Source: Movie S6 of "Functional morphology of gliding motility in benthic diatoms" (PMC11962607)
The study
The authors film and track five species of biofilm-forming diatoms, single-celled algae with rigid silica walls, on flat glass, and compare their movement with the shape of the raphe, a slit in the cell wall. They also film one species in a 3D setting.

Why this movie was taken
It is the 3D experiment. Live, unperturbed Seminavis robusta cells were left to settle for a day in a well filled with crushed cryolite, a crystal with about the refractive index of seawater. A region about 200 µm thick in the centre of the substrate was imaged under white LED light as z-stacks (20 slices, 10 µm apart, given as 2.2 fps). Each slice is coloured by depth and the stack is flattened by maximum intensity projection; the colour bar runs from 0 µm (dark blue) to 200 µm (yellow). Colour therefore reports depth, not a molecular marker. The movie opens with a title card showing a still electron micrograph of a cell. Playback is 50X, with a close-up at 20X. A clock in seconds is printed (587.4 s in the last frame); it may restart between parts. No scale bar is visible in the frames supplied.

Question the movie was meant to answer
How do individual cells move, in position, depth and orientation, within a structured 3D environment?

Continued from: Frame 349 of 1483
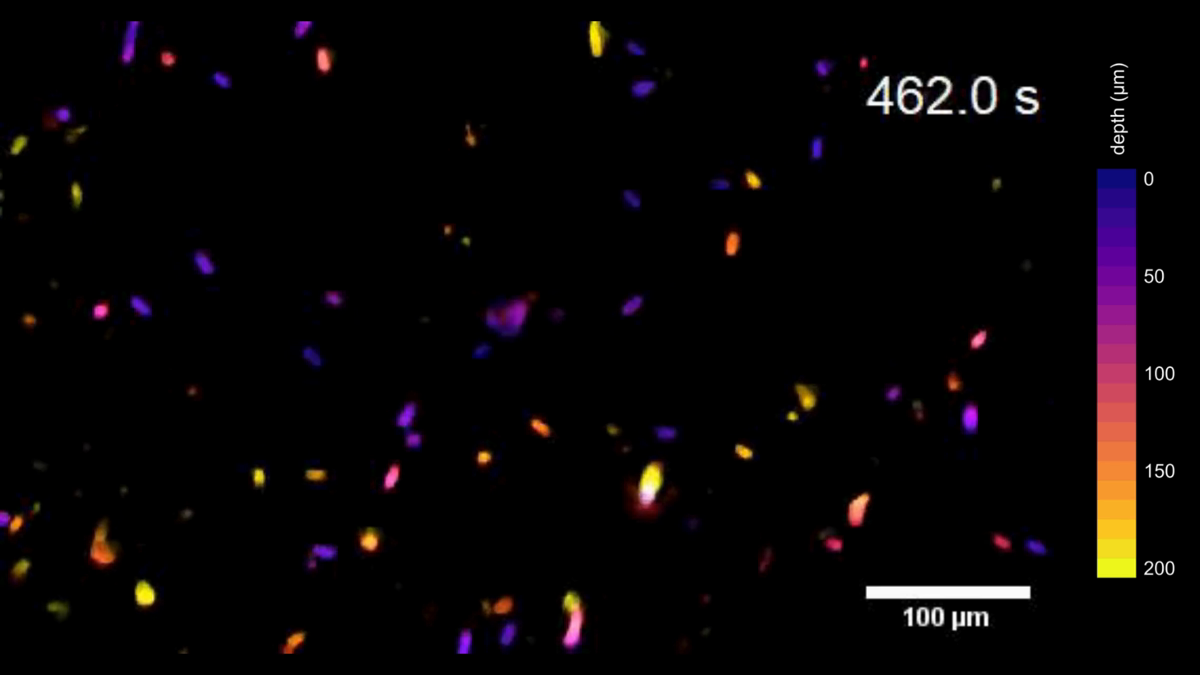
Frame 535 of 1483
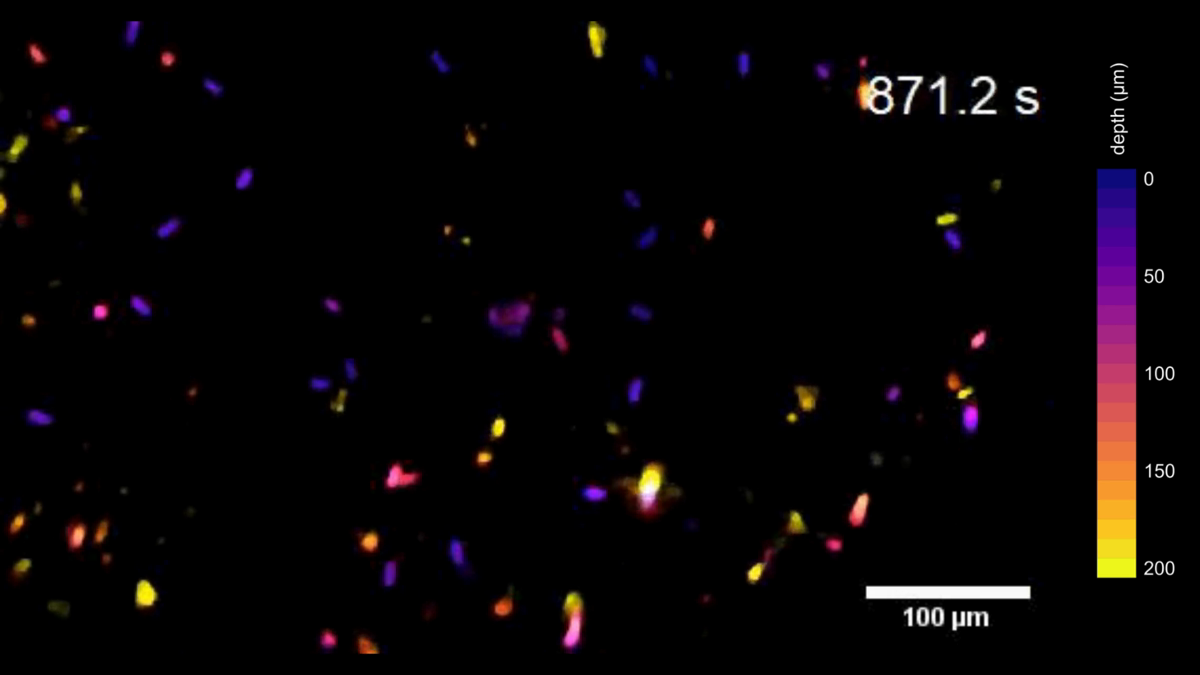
The fixed and travelling groups stay largely separate over nearly seven more minutes (clock 871.2 s), but they are not sealed off. A small deep cell arrives beside a stationary shallow cell near the right-hand edge by about 600 s, settles by 667 s, then holds its place. It may have lost raphe traction, wedged, or simply paused.

The mid-depth resident described earlier receives company again: a similar-depth profile touches or overlaps it near 600 s, is gone by 667 s, and another overlaps it at 871 s from a different side. The resident still does not budge. Recurrent visits at a matching depth suggest a shared grain surface or crevice that channels gliders, perhaps one cell returning; attraction cannot be shown.

Elsewhere, shallow to deep travellers keep redistributing with no obvious slowing or common direction. Their motility therefore persists, while the bright deep pair and many others remain fixed for unknown reasons.

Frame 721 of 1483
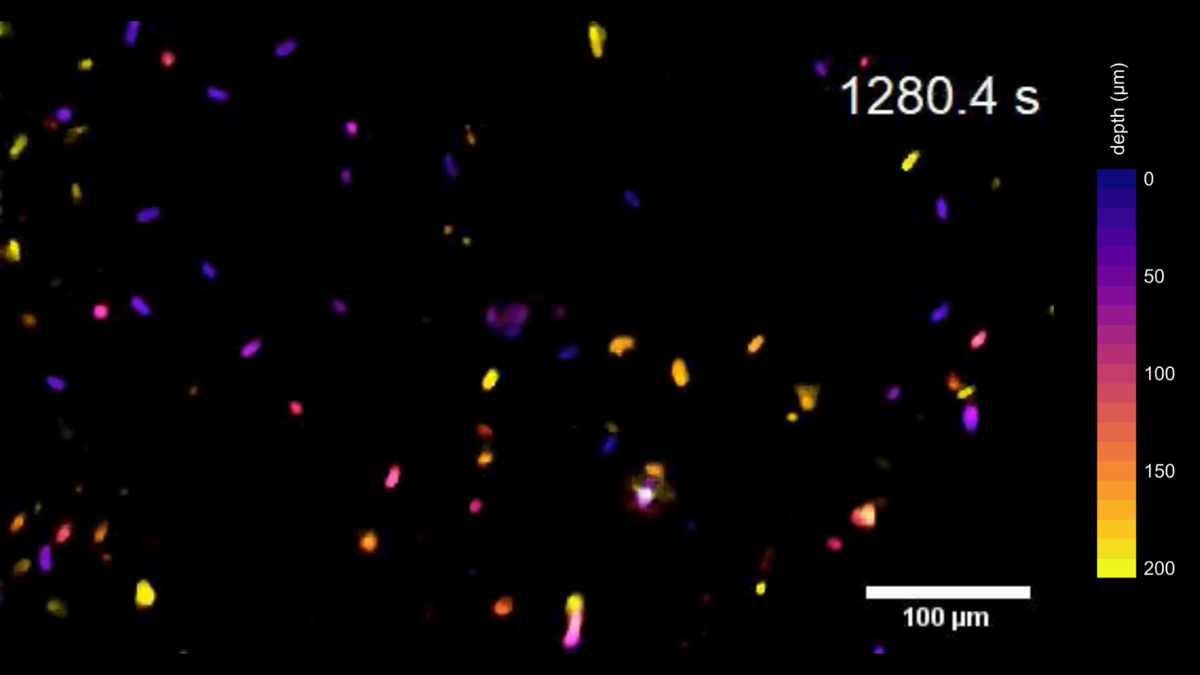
The fixed cells stay fixed through nearly seven more minutes (clock 1280.4 s), and one apparent loss is doubtful. The deepest member (near 200 µm) of the bright lower-centre cluster keeps its place and pose until 1274 s; at 1280 s only the paler part remains, with a smaller profile near 160 µm. The same cell faded at about 812–818 and 845 s and came back unchanged, so shading by something above it, or a small tilt, is more likely than a departure.

Visitors meanwhile come and go around this cluster. A mid-depth glider (near 105–115 µm) parks beside it from about 977 to 1069 s, then slides past its base and moves away by about 1135 s, and similarly deep cells lie close by from about 937 to 1043 s. None displaces the pair. A glider can thus stop for over a minute and set off again.

To the upper right of this cluster, several travellers coded about 140–180 µm keep shifting and turning in the later minutes. They probably share a grain surface that holds them at similar depth, rather than attracting one another.

The mid-depth resident is alone again, which weakens my idea of a crevice that channels gliders. The deep cell near the right-hand edge stays parked, so its stop has outlasted ten minutes.

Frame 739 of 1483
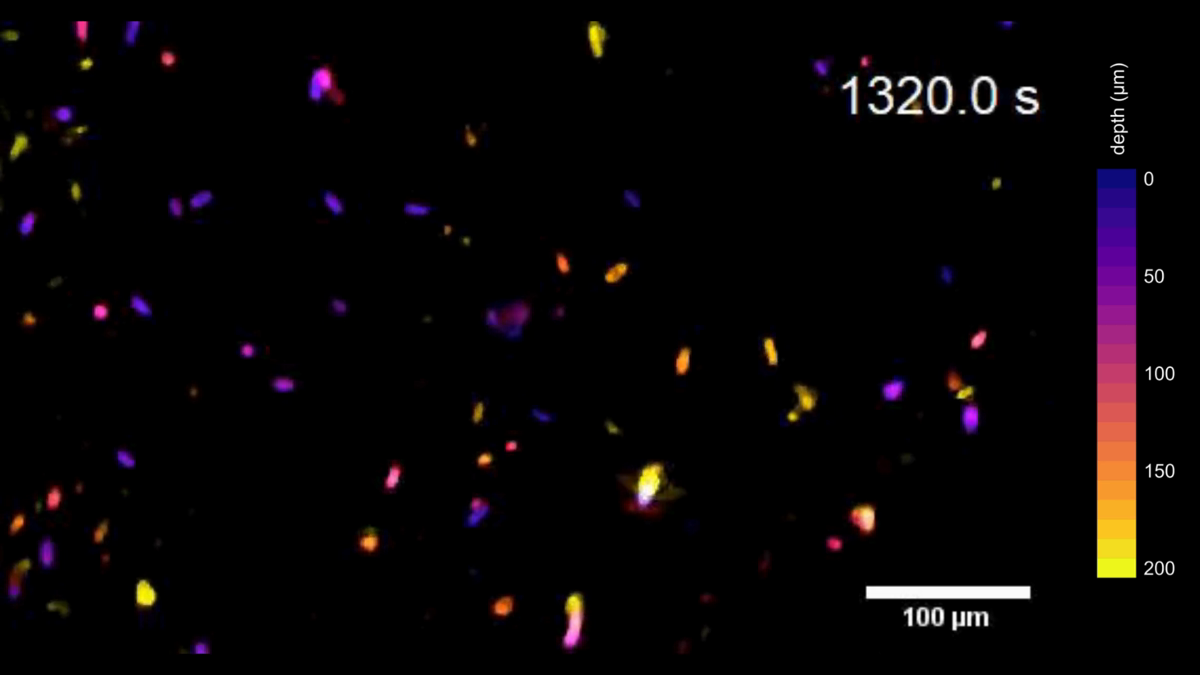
A gliding cell reverses sharply near the top centre. A shallow cell heads one way until about 1300 s, then doubles back on a different line at a similar 2–3 µm/s in projection, swinging from steep to nearly level. Its code moves from roughly 5–10 to 20–30 µm as it turns and stays there for three samples, a change of only one or two depth steps. Reversed raphe traction, perhaps with transfer to another grain face, could explain it.

A lobed profile near 150–160 µm glides about 34 µm in 20 s, bends into a V at 1306.8 s, then resolves into two cells moving apart. Rigid walls cannot bend, so two cells were overlapping or touching; parting argues against permanent attachment.

The deepest cell of the lower-centre cluster is bright again by 1300 s, in its old place and pose, after about 20 s of being faint or hidden. The return supports a passing loss of its signal, not a departure, so it still belongs with the fixed cells.

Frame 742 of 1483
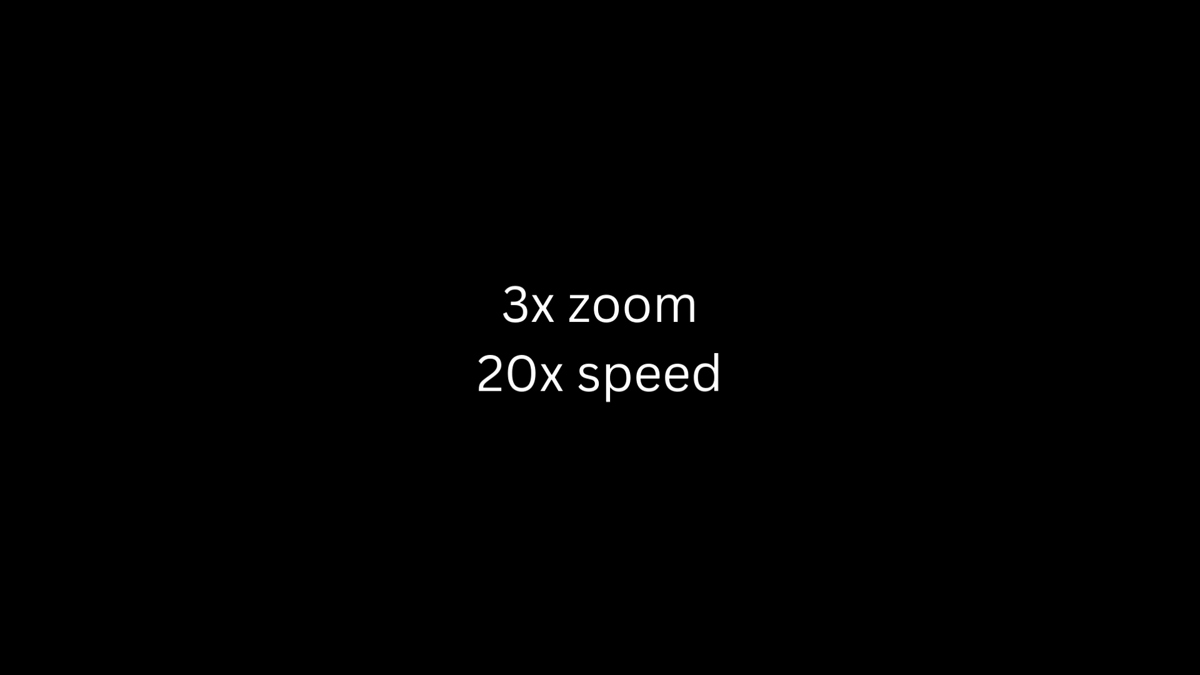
No *S. robusta* cell is visible here: a caption closes the wide view and announces a threefold close-up at slower playback, so this interval shows nothing new about the cells. The wide view ends at 1320 s with travellers still redistributing, so gliding lasted at least 22 minutes in this pore space, alongside cells that held their places for most or all of that time.

The clock in the wide view advanced about 2.2 s per movie frame. A cell gliding at 3 µm/s would therefore move roughly 7 µm between stacks, less than its own length in most cases, so individuals should be traceable if the close-up keeps that sampling. This could test whether reversals follow the cell's long axis, as raphe traction predicts, and whether apparent pitching comes with a real change of depth. Enlargement alone cannot refine the 10 µm depth steps or reveal the index-matched grains.

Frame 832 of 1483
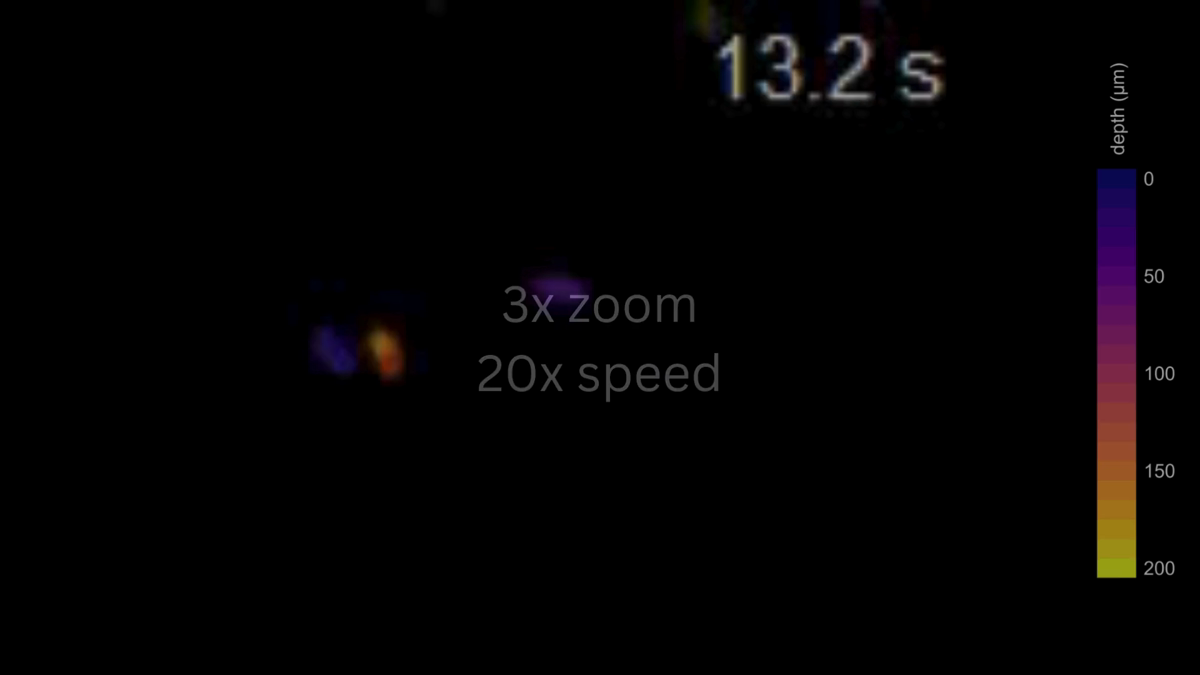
The close-up returns to the start of the same recording: its clock and its cells match the wide view from the opening seconds, around the long-fixed shallow cell near the top centre. Three *S. robusta* cells share this small region at different depths, and each moves independently. The deep cell lies nearly level beside the shallow resident (about 20 µm) until about 9 s and stands steep by 13.2 s, while the resident keeps its oblique pose. Well over 100 µm of depth separates them, so contact cannot explain the turn; a pivot about an attached region or uneven raphe traction on a tilted grain face is more likely.

The turned cell also carries a depth gradient, from about 155–165 µm at its upper end to 125–135 µm at the lower. This supports pitching, though the span exceeds a cell length (about 15 µm), so axial blur or movement during the stack probably exaggerates it.

A third cell, near 45–55 µm, glides about one cell length (roughly 13 µm) in the first 7 s, about 2 µm/s, and then holds still to 13.2 s. The dim opening view makes that first stretch tentative.

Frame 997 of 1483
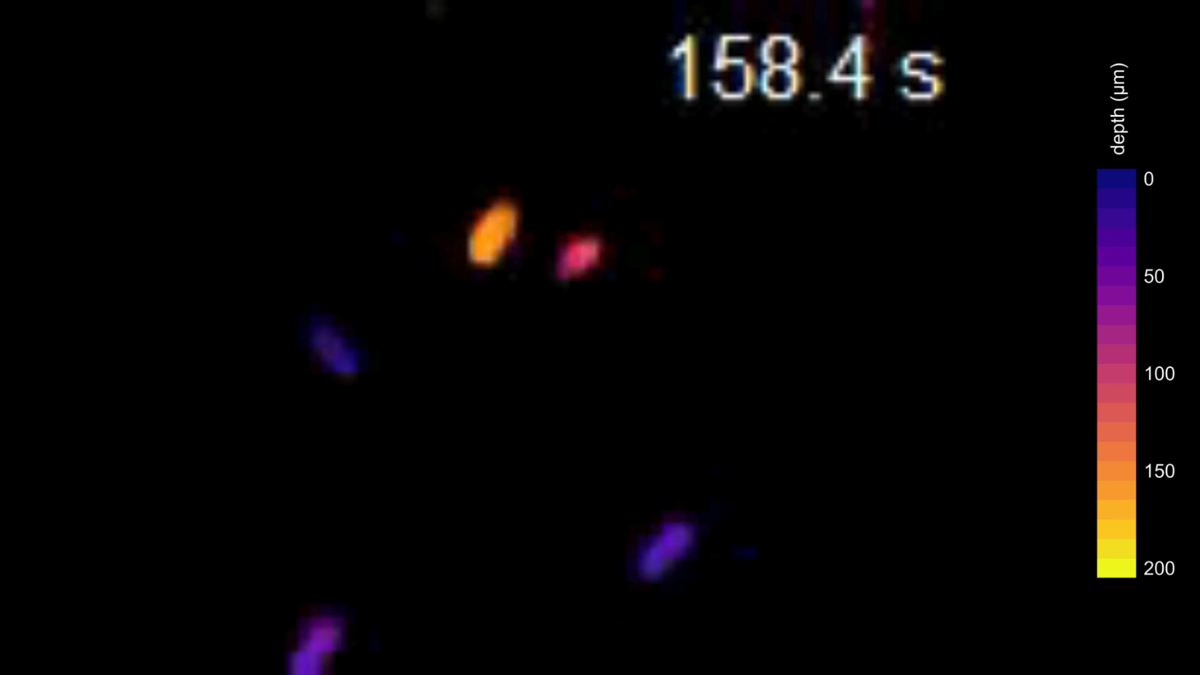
Gliders now cross most of the stack, toward both shallower and deeper levels. The deep cell leaves the shallow resident and climbs from about 155 µm at 38 s to 100 µm by 60 s and about 45 µm by 73 s, roughly 3 µm/s in depth, with a compact profile for much of the way. A rigid cell looks so when pitched toward the viewing axis, so raphe traction is probably carrying it up a steep, unseen grain face. It then reaches the other shallow glider; the two overlap at similar depth from about 83 to 96 s, where contact is possible, and part.

One of the pair parks near 25 µm from about 120 s to the end. The other turns and dives, from about 25 µm at 132 s to 65 µm at 147 s and 95 µm by 158 s, shortening to 6–9 µm as the descent starts. Sinking could help a cell in one direction, but not drive similar speeds in both.

A different cell enters from the left near 83 s at about 65–75 µm and descends to about 150 µm by 150 s. It crosses the resident near 136–145 s, over 100 µm of depth away, so without contact. The resident (about 20 µm) keeps its place and pose throughout.

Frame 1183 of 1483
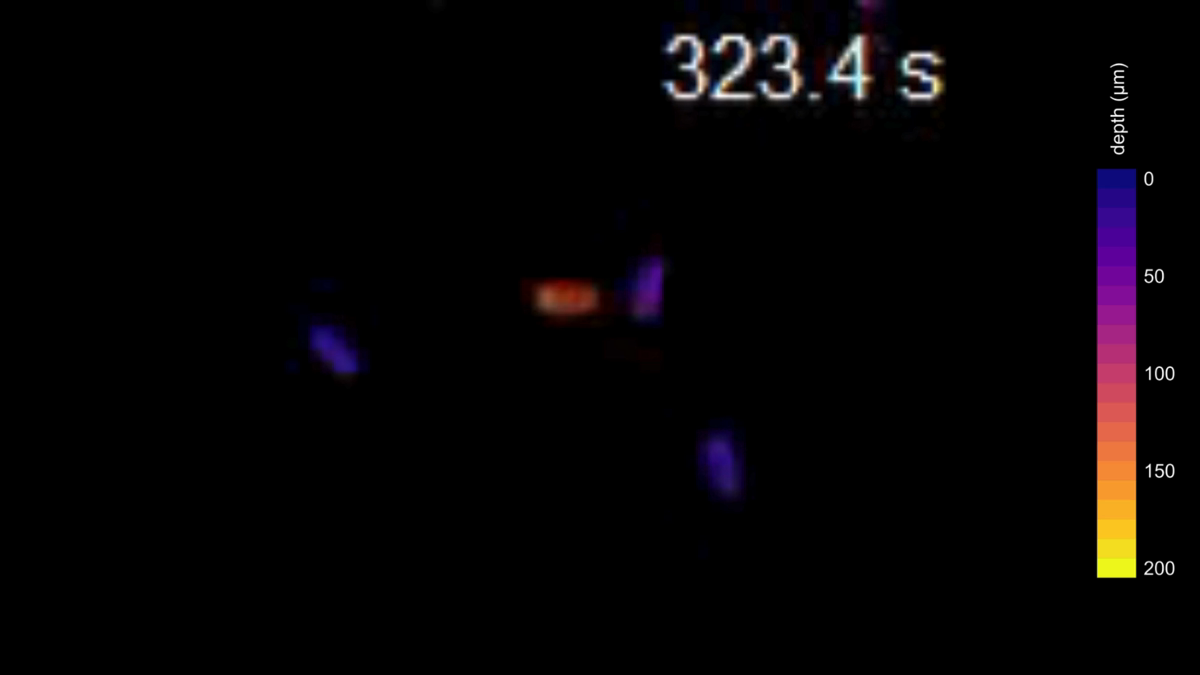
Pitch and depth now change together in both directions. The diving cell goes on from about 95 µm at 158 s to about 190 µm by 189 s, briefly overlapping another deep cell near 167 s, and leaves the view by about 230 s. A climber goes from about 115 µm at 273 s to 85 µm at 290 s and 45 µm at 310 s, nearly 2 µm/s in depth. Midway it is compact (6–7 µm), as a rigid cell looks near end-on, then it lengthens again; raphe traction carrying it up a steep, unseen grain face would explain both. It ends beside a deeper neighbour, but about 100 µm of depth separates them.

That neighbour, which crossed behind the resident earlier, shuttles from about 165 s within three to four cell lengths, between about 125 and 155 µm. It is often steeply aligned with its line of travel, holds one spot from about 226 to 257 s, and later turns level. Reversing traction, perhaps within a crevice, is likely.

The glider parked near 25 µm stays until about 207 s, then moves off and deepens to about 45 µm by 242 s, so a stop of nearly 90 s was reversible. The shallow resident stays fixed throughout, even as several cells enter and redistribute.

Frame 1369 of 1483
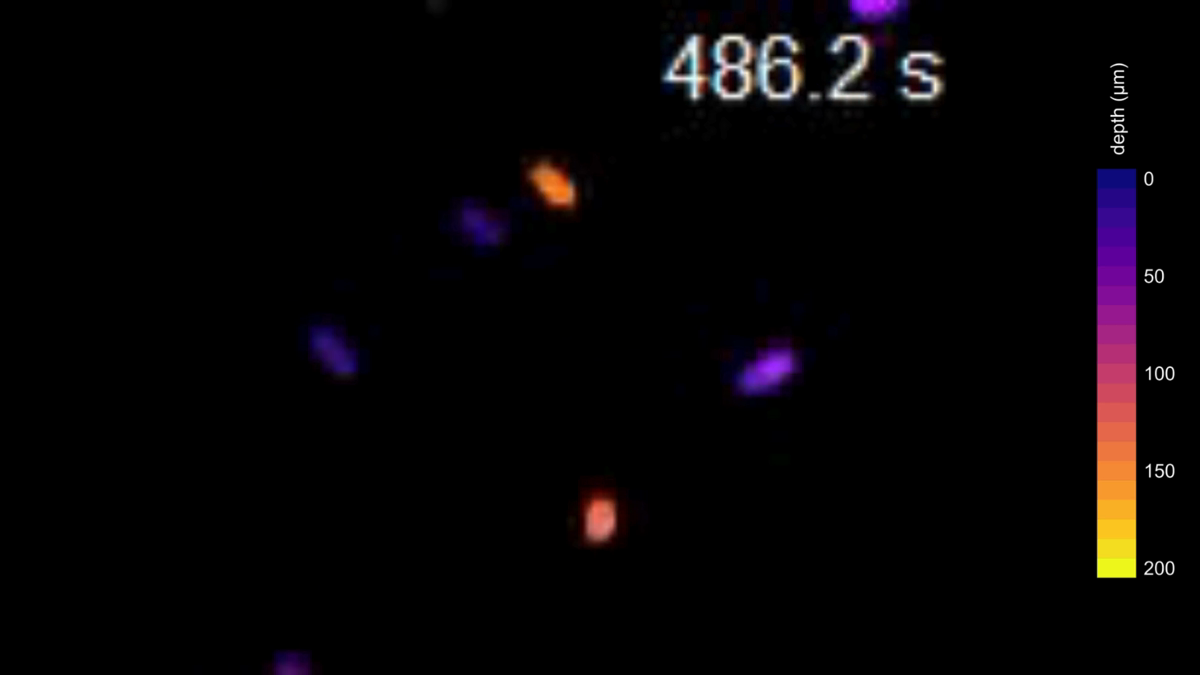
Depth changes go on in both directions, so moving between levels is a common part of gliding here. The recent climber parks near 25–35 µm until about 347 s, when another shallow cell reaches it. From about 350 to 368 s the two form one long profile at similar depths and shift together by about a cell length, so they may be touching; they then part, and which is which is uncertain. One glides off near 20 µm. The other descends to about 80 µm by 390 s, climbs back to about 35 µm by 424 s (about 1.4 µm/s) and reaches 15–25 µm by 466 s, turning repeatedly.

A second cell appears at about 195 µm near 425 s as a compact profile of 5–8 µm, as if arriving end-on from beyond the imaged volume. It rises to about 155 µm by 470 s, roughly 0.9 µm/s, and lengthens. A third goes from about 150 to 120 µm as it doubles back slightly and shortens, again suggesting pitching. Raphe traction along tilted, unseen grain faces fits all three.

The deep shuttler heads away from about 370 s, deepens to about 165 µm or more, and crosses the left edge by 403 s; any crevice did not trap it. The shallow resident stays fixed.

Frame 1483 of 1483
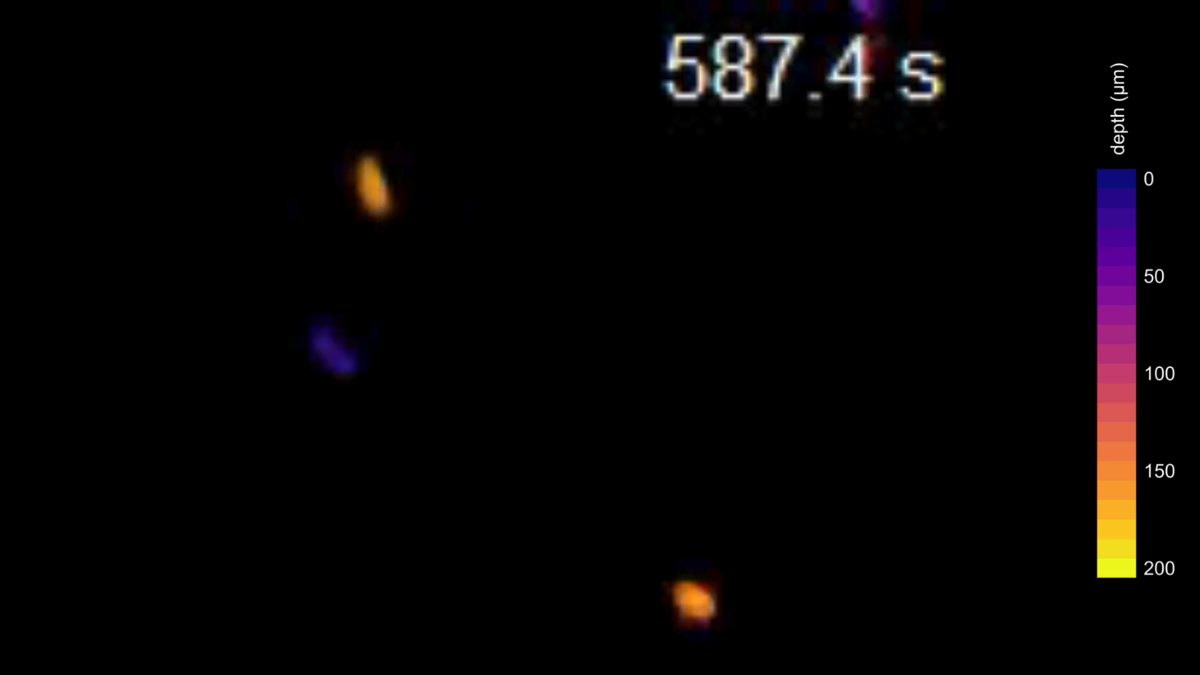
Deep gliders now stop, turn and reverse their depth trend. The one near 145 µm at 490 s rises to about 135 µm by 511 s, then sinks to 155–165 µm as it approaches the resident along its own long axis. It changes pose near 550–558 s, pauses from about 564 to 577 s, and leaves on a different line, again along its axis. Reversed raphe traction, or transfer to another unseen grain face, could produce that sharp turn.

A second cell goes from about 120 to 145 µm by 492 s, shifts once, then parks near 135 µm with a fixed pose from about 519 to 577 s. It then glides off, covering about 37 µm in 10 s (3.7 µm/s), with its profile shorter and its code near 145–160 µm. A parked cell can thus resume at full speed within seconds. The earlier upward moves therefore show no lasting bias.

Other shallow gliders are gone by 521 s, one after rising to about 20 µm. The shallow resident stays fixed to the end, for reasons the movie cannot reveal.

